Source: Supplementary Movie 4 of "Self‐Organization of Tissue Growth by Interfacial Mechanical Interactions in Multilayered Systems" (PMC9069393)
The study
The authors grow single-clone sheets of cultured cells on a substrate, with free space around them so that they do not touch a boundary, and also study embryonic chicken skin. They ask how mechanical interactions between a growing cell layer and the layer beneath it affect the shape of the tissue, and compare cell types, including HeLa and MDCK (Madin-Darby canine kidney) cells.

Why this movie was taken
It is part of the description of how MDCK sheets behave during growth. It shows one MDCK cell sheet in a single panel; no inhibitor or other treatment is stated. It is a greyscale transmitted-light view with no fluorescent marker, so brightness does not report any molecule. Live cells were kept at 37 °C and 5% CO2; the methods give one image every 10 min for general live imaging. The printed clock runs from 0 to 600 min in the usable frames. Scale bar 250 µm (bottom right).

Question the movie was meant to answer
What do an MDCK cell sheet and the cells within it do over time as the sheet grows freely?

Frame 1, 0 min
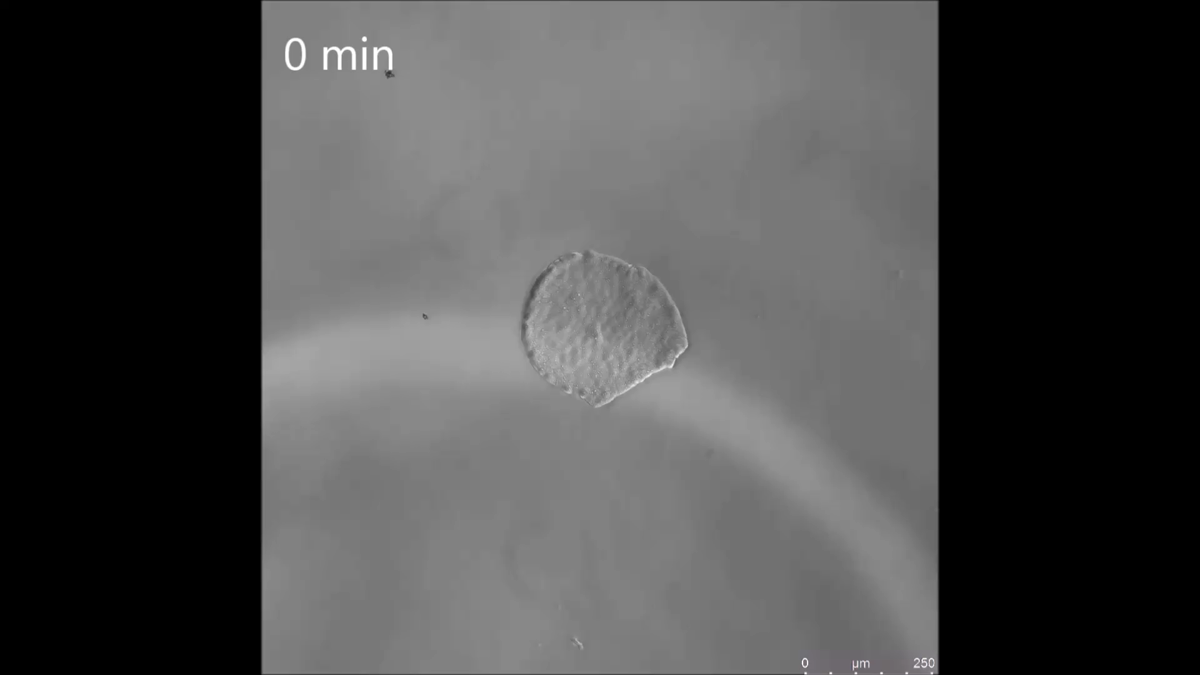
The system is a small epithelial colony of MDCK cells, a kidney tubule line, grown from a single clone. In such sheets, E-cadherin junctions tie neighbouring cells together and link their actomyosin, so tension passes from cell to cell, while integrin adhesions at the base grip the substrate. In other MDCK work, cells at a free margin either crawl outward with lamellipodia or are held in by a contractile actin cable along the edge, while division adds cells inside. The outline of the colony reflects the balance between growth, crawling, edge tension and grip on the layer below. The movie asks how that balance plays out when nothing confines the sheet.

At the start the colony is compact and cohesive, about 300 µm across, and the fine, closely spaced relief of its interior suggests tightly packed cells, probably several hundred, with no gaps between them. Most of its margin is smoothly rounded, as expected if the edge is under tension, with no long fingers or escaped single cells. One side is instead nearly straight and ends in two corners, so the edge is not mechanically uniform; cells pulling outward at the corners could explain this, but one frame cannot show it. The surrounding substrate is cell-free, leaving room to spread in every direction.

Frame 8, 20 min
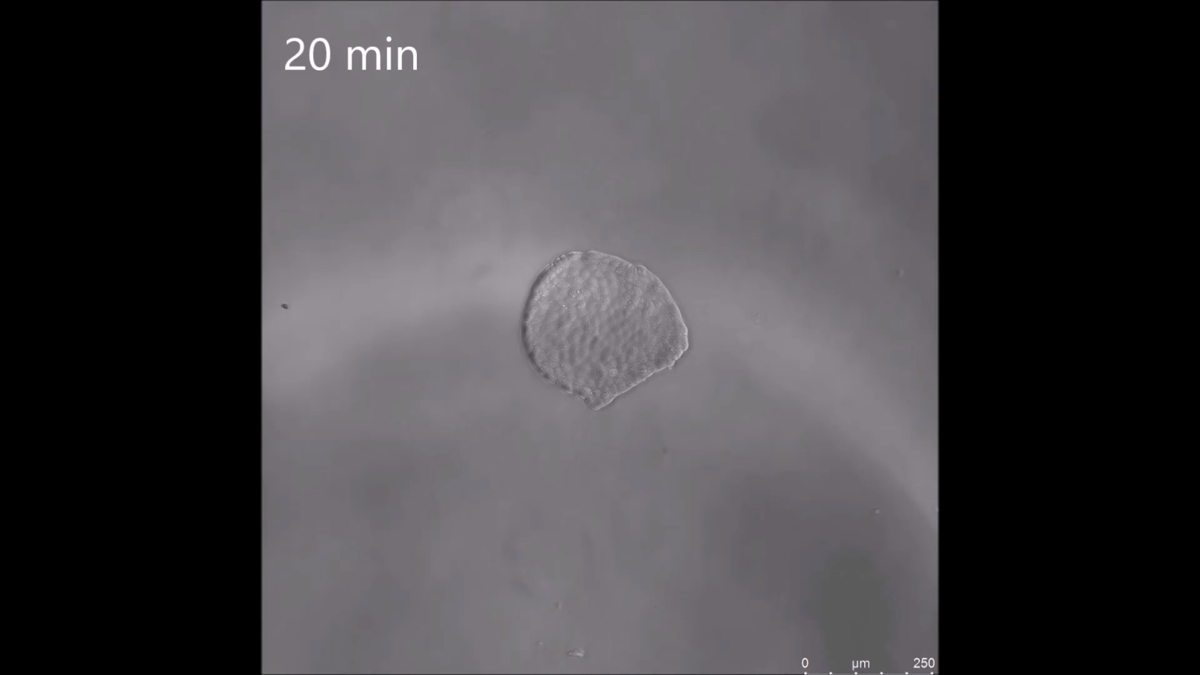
The colony holds its size and position over these 20 min, so any outward crawling at its edge is either very slow or balanced by tension along the margin and by cell-cell cohesion. This is expected for so short a time: MDCK cells in other cultures take most of a day to divide, so growth alone would add only about 1–2% to the area, too little to see here.

The only hint of activity is at the two corners flanking the straight side. The cells at one corner have become slightly blunter, while those at the other form a small, more distinct tip with a shallow indentation beside it. Marginal cells there are probably extending and retracting on their adhesions, though the changes are close to the limit of what can be resolved. The interior cells stand out more clearly as rounded bumps, but the illumination and perhaps focus also shifted, so this cannot be read as the cells doming or contracting.

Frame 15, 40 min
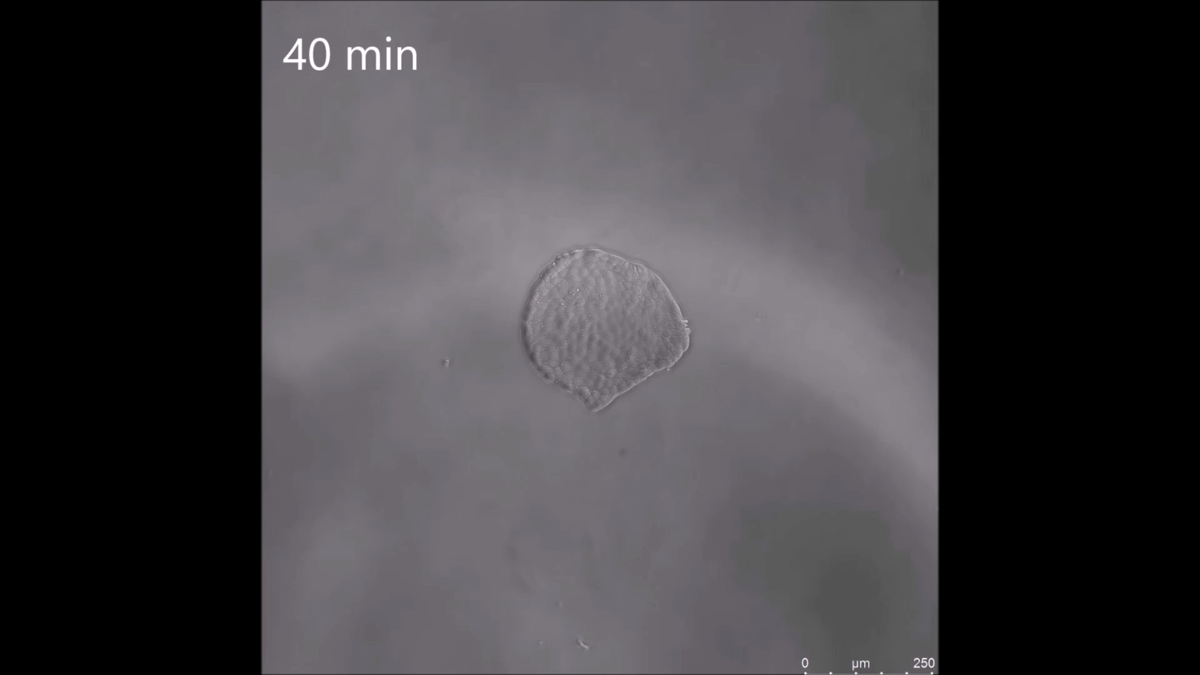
The colony's outline stays almost stationary, but its interior is starting to move. Cells in its middle shift together toward the left margin by a few micrometres over these 20 min, near the limit of what can be resolved, so neighbours already seem to coordinate their crawling. The pointed lower corner also advances by about 5 µm, while the rounded margin at the top holds. Such slow, slight spreading would fit marginal cells at that corner gaining a little ground by crawling while their neighbours hold them back.

The clearest change at the edge is at the right-hand corner, where two or three tiny knobs project from the margin at 40 min after being absent at 30 min. They are much smaller than a cell, so they could be blebs, short protrusions of an edge cell, or debris stuck to the colony. They are not a multicellular finger or an escaping cell. Just below, the small tip seen earlier is less distinct, which fits local extension and retraction rather than sustained advance. The straight side persists, so the asymmetry in the edge has not relaxed.

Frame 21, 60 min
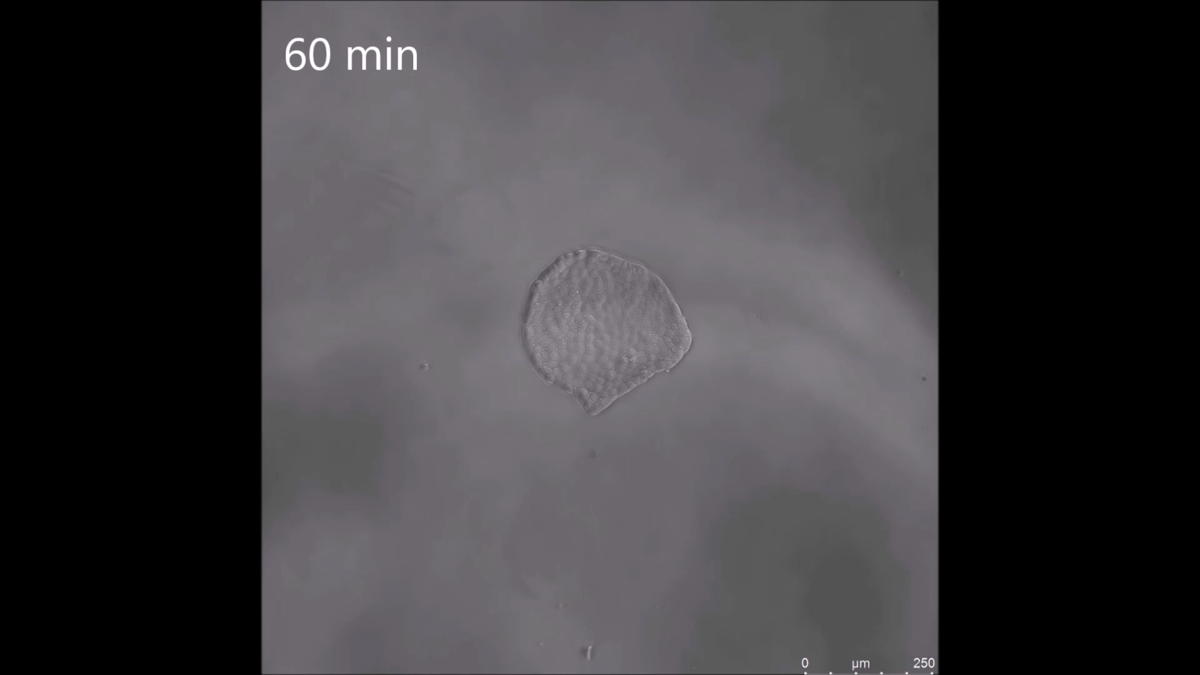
The two corners of the colony are gaining ground slowly while the rest of the margin holds. This fits edge cells pulling outward locally against tension that keeps their neighbours in line. The lower corner has moved out by about 5 µm and become more pointed, and the margin on its left flank now curves inward, as an edge under tension would between a firmly anchored tip and the cells behind it. The right-hand corner has also filled out slightly into a smooth point.

Inside, cells in the middle move together toward the left margin at about 12 µm/h, although that margin does not visibly move out. The sheet is therefore rearranging internally, not only at its edge.

The tiny knobs at the right-hand corner shrank by 50 min and were gone by 60 min. Lasting ten minutes or more is long for ordinary blebs, which usually retract within a few minutes, so short-lived protrusions or debris that detached now seem likelier. Either way, they did not seed a finger. A few brighter bumps near the straight side could be cells rounding up for division or extrusion, but one frame cannot tell. No gaps open, so cohesion holds.

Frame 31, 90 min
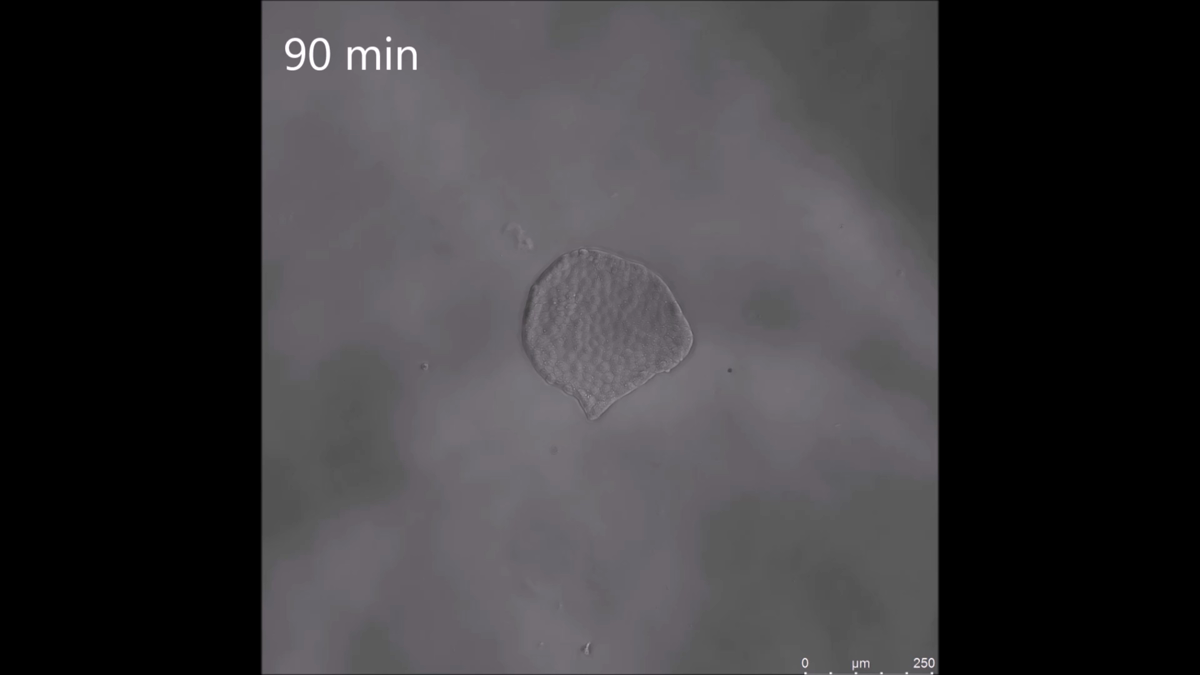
The lower corner is now advancing steadily, which fits a few edge cells there pulling outward while the tissue behind holds together. Its tip gains roughly 10 µm over these 30 min, little by little. That pace, about 20 µm/h, is somewhat below the roughly 30 µm/h reached by the edges of larger MDCK sheets [PMC7498264] and far too fast and local for division to explain. The tip has narrowed, and its flanks now curve inward, as a tensed margin would beside a firmly gripping point. Leader-like cells with lamellipodia probably do the pulling, but neither lamellipodia nor actin can be seen here.

The interior does not simply follow that tip. Its central cells stream together toward the left margin at about 15 µm/h, while the margin there gains at most a few micrometres. The cells are therefore beginning to pack together on the left and to spread on the right. Coupled crawling by many cells, rather than pull from one corner, probably drives this.

Cells remain joined without gaps, and the tip is still too short to call a finger. The brighter bumps near the straight side sank back into ordinary relief by 70 min. Such a brief rounding would fit a cell dividing, but no daughter pair could be followed.

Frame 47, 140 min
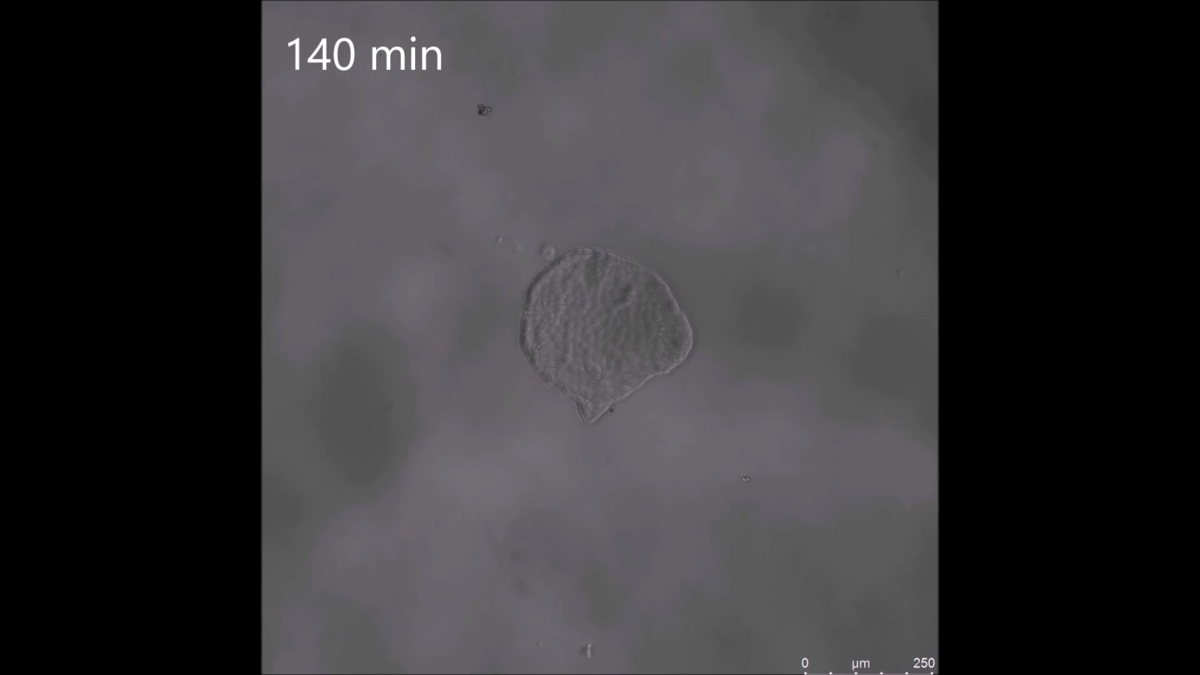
The interior of the sheet now streams as one body toward the left margin, at about 20–25 µm/h in its middle, while that margin creeps out by only about 5 µm in 50 min. Neighbours probably coordinate their crawling through their junctions, so a large group moves the same way. With the margin lagging, cells must crowd on the left and spread on the right.

The lower corner is still extending, but more slowly, and it is broadening. The tip gains roughly 8 µm in 50 min, about half its earlier pace, and becomes blunt, with a step on its left flank. Recruitment of neighbouring edge cells would explain this, as would partial retraction of a protrusion. The right corner holds, so spreading remains uneven.

The relief also becomes coarser than single cells: a dark patch lies near the right side by 100 min, and by 140 min creases and ridges run through the upper half. Crowding and shearing in the moving layer would bend it this way; fluid pumped beneath it, as MDCK layers do, or focus could contribute. A rounded body now beside the upper-left margin approached from outside, so it is not an escaping cell.

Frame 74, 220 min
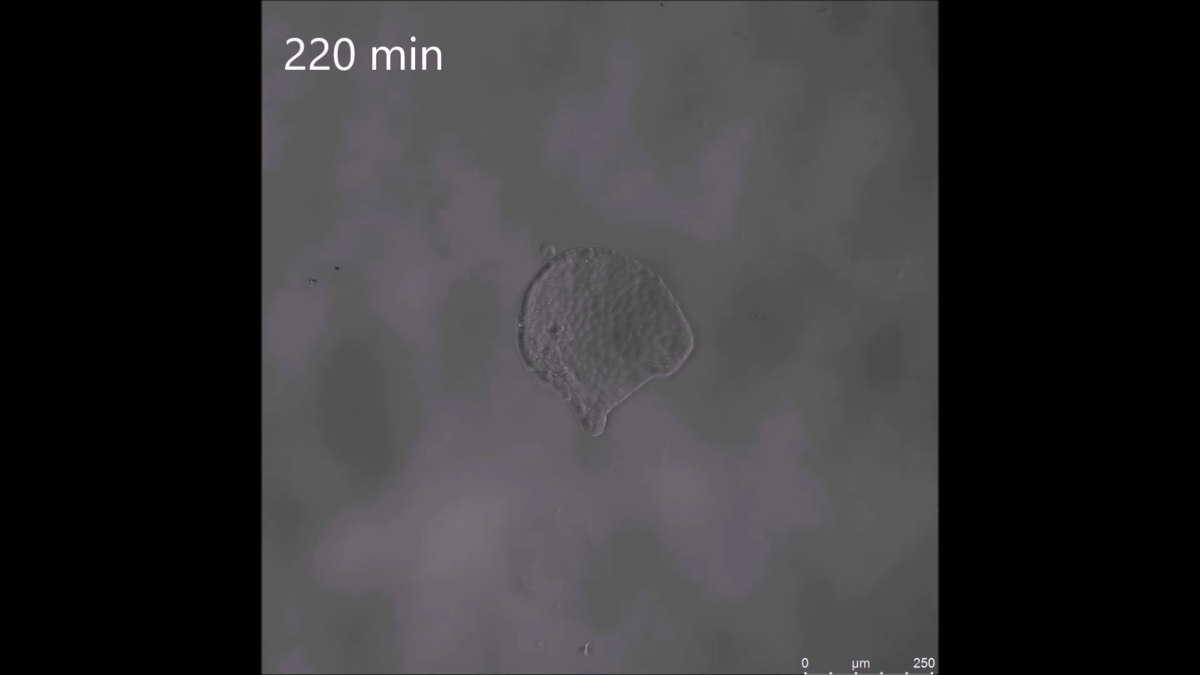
Cells inside the sheet keep streaming together toward the left margin, peaking near 29 µm/h around 160 min and slowing to about 18 µm/h by 220 min. That margin creeps out only a few micrometres, so the left half is compressed by roughly 10% while the right half is stretched by a similar amount. This probably explains why a smoothly bumpy right region now meets a rougher, beaded band of small, crowded cells on the lower left. The creases shift as the cells carry them along, so trapped fluid is not needed to explain them, though it could contribute.

The lower corner meanwhile becomes a short, blunt finger, probably because a few edge cells crawl outward while tension holds back the margin beside them. Its tip gains about 25 µm in 80 min, slowly until 160 min and faster afterward. It stays joined to the sheet and is only about 35 µm wide, so the broadening at 140 min was temporary. A notch now marks its right flank, and the once-straight side bows inward between the finger and the rounded right corner, as a tensed edge would between two outward-pulling points. The finger thus advances roughly across the main stream, not along it.

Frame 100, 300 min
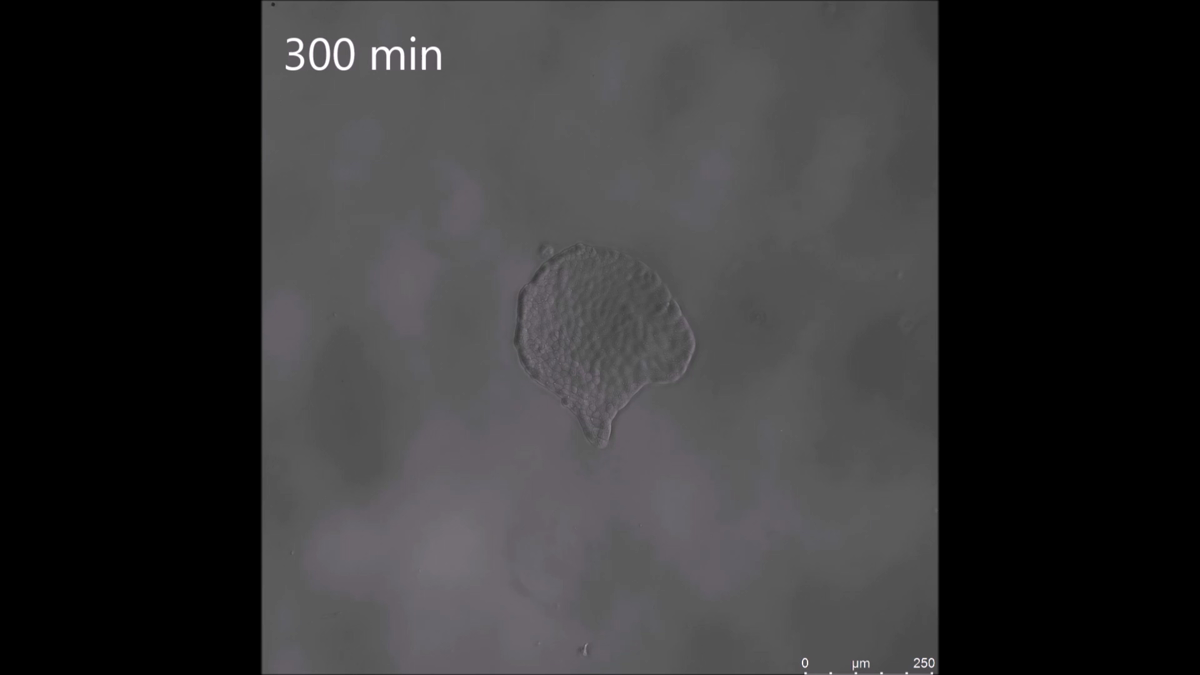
The stream inside the sheet dies away and turns around. Central cells slow, stop near 260–270 min and by 300 min move back toward the right lobe at about 15–18 µm/h. Crowding that built up on the left may push back on the cells there, or the cells may have repolarised together; the frames cannot separate these. Cells in the lower part now also move down toward the finger, at about 9 µm/h, so tissue behind feeds its base.

The finger keeps advancing while still attached to the sheet. Its tip gains about 25 µm in 80 min, at about the same average pace as before, and the notch on its right flank smooths into a longer concave neck.

The right corner swells toward the finger as a broad lobe, gaining roughly 15 µm, and the margin between them bends into a deeper bay. Tension along that edge probably holds it back between two advancing regions. The top and left margins creep out by about 5 µm.

A cobblestone of closely packed cells covers the left and lower parts, where the stream had piled them up, and longer ridges run through the right. One interior cell, seen as a dark body by about 240 min, splits into two adjoining spots at 260 min and then flattens, so it probably divided. No gaps or escaping cells appear.

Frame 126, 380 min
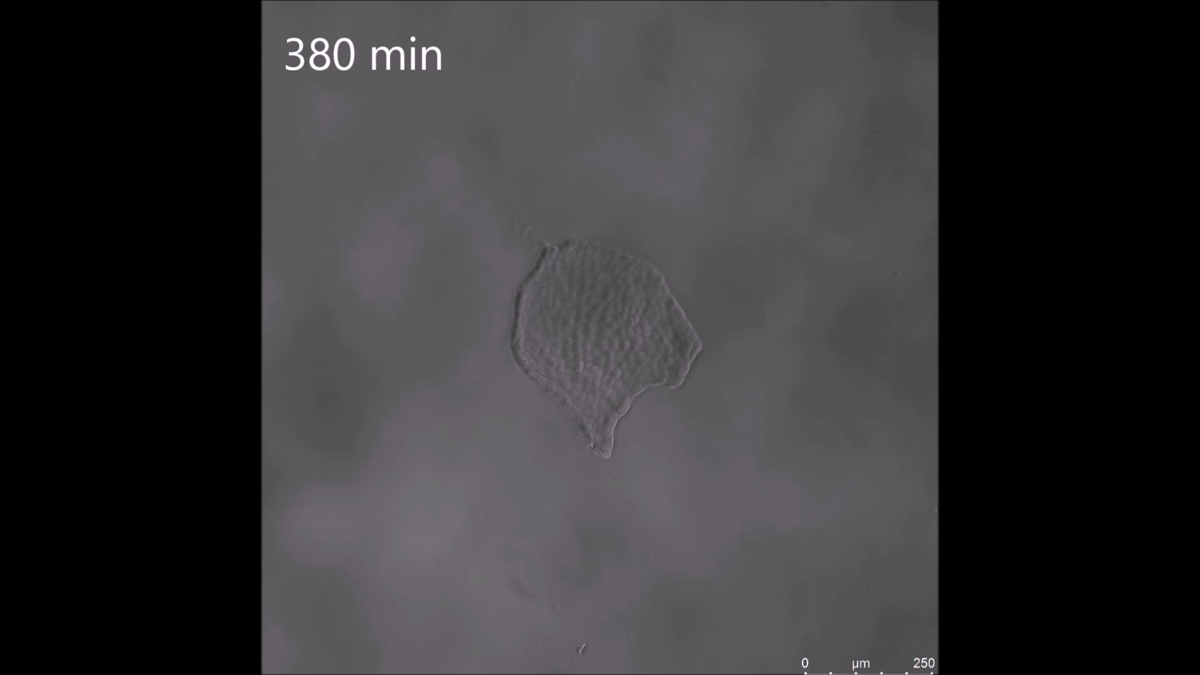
The interior now streams strongly toward the right lobe, accelerating to nearly 40 µm/h in the middle, while the lobe's edge advances only about 15 µm in 80 min. Cells therefore crowd behind the right margin, and the left half, packed earlier, spreads again by roughly a third in area. On the lower left the beaded band accordingly opens into more elongated ridges, many running toward the finger, as stretched cells would.

The outline changes from a rounded colony with one finger into an angular one, probably because edge cells grip and pull at several separate points while tension straightens the margin between them. The lower finger gains about 20 µm, a little slower than before. Its left flank has straightened and its base has widened into a wedge, so neighbouring cells are now probably being drawn forward with it.

The right lobe sharpens from about 340 min into a pointed corner, with a second, blunter corner below it; the stream arriving behind may push or recruit its edge cells. The bay between this lobe and the finger persists. The left margin still creeps out about 10 µm, against the stream. At the upper left a new corner forms where the rounded body lay, with faint material trailing outside, perhaps debris or a thin protrusion. The sheet stays continuous.

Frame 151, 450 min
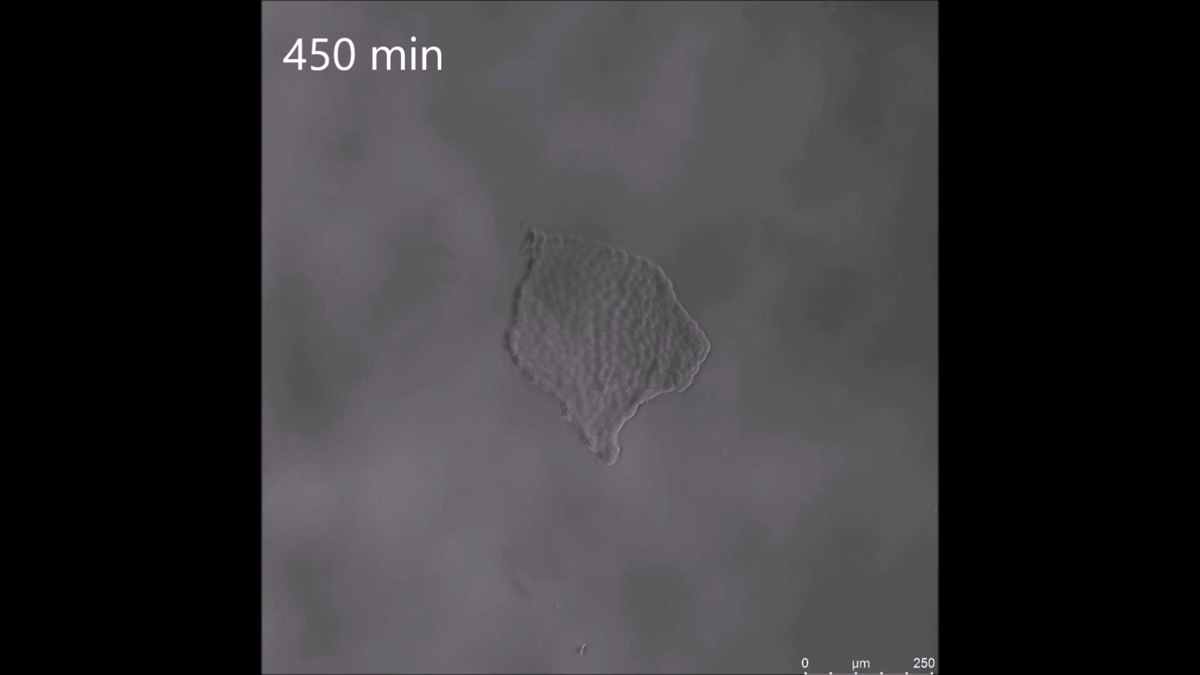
The interior stream toward the right lobe is at its fastest, about 35–40 µm/h in the middle around 390 min and still about 30 µm/h at 450 min. Most of the sheet moves together, yet the right corner gains only about 15 µm and blunts, so cells press up behind a slower margin; small, tightly packed cells now line it. The left half continues to stretch.

Against that stream, the upper-left corner advances about 40 µm, mostly before 420 min, and ends as a small forked tip. The faint material outside it stays nearly in place as the corner reaches it. This fits edge cells gripping something already anchored there, such as debris or a thin protrusion of their own. With the bulk moving the opposite way, local crawling must drive this corner. The left margin below becomes concave, probably because tension along the edge holds it back between the corner and the left bulge.

The lower finger gains only about 15 µm, and its tip rounds into a knob, perhaps as its edge cells spread less or bunch together. The bay beside the finger becomes shallower as its margin moves outward. A small knob on the finger's left flank could be a protrusion or a loosening cell. Rows of cells still run toward the finger, and no gaps open.

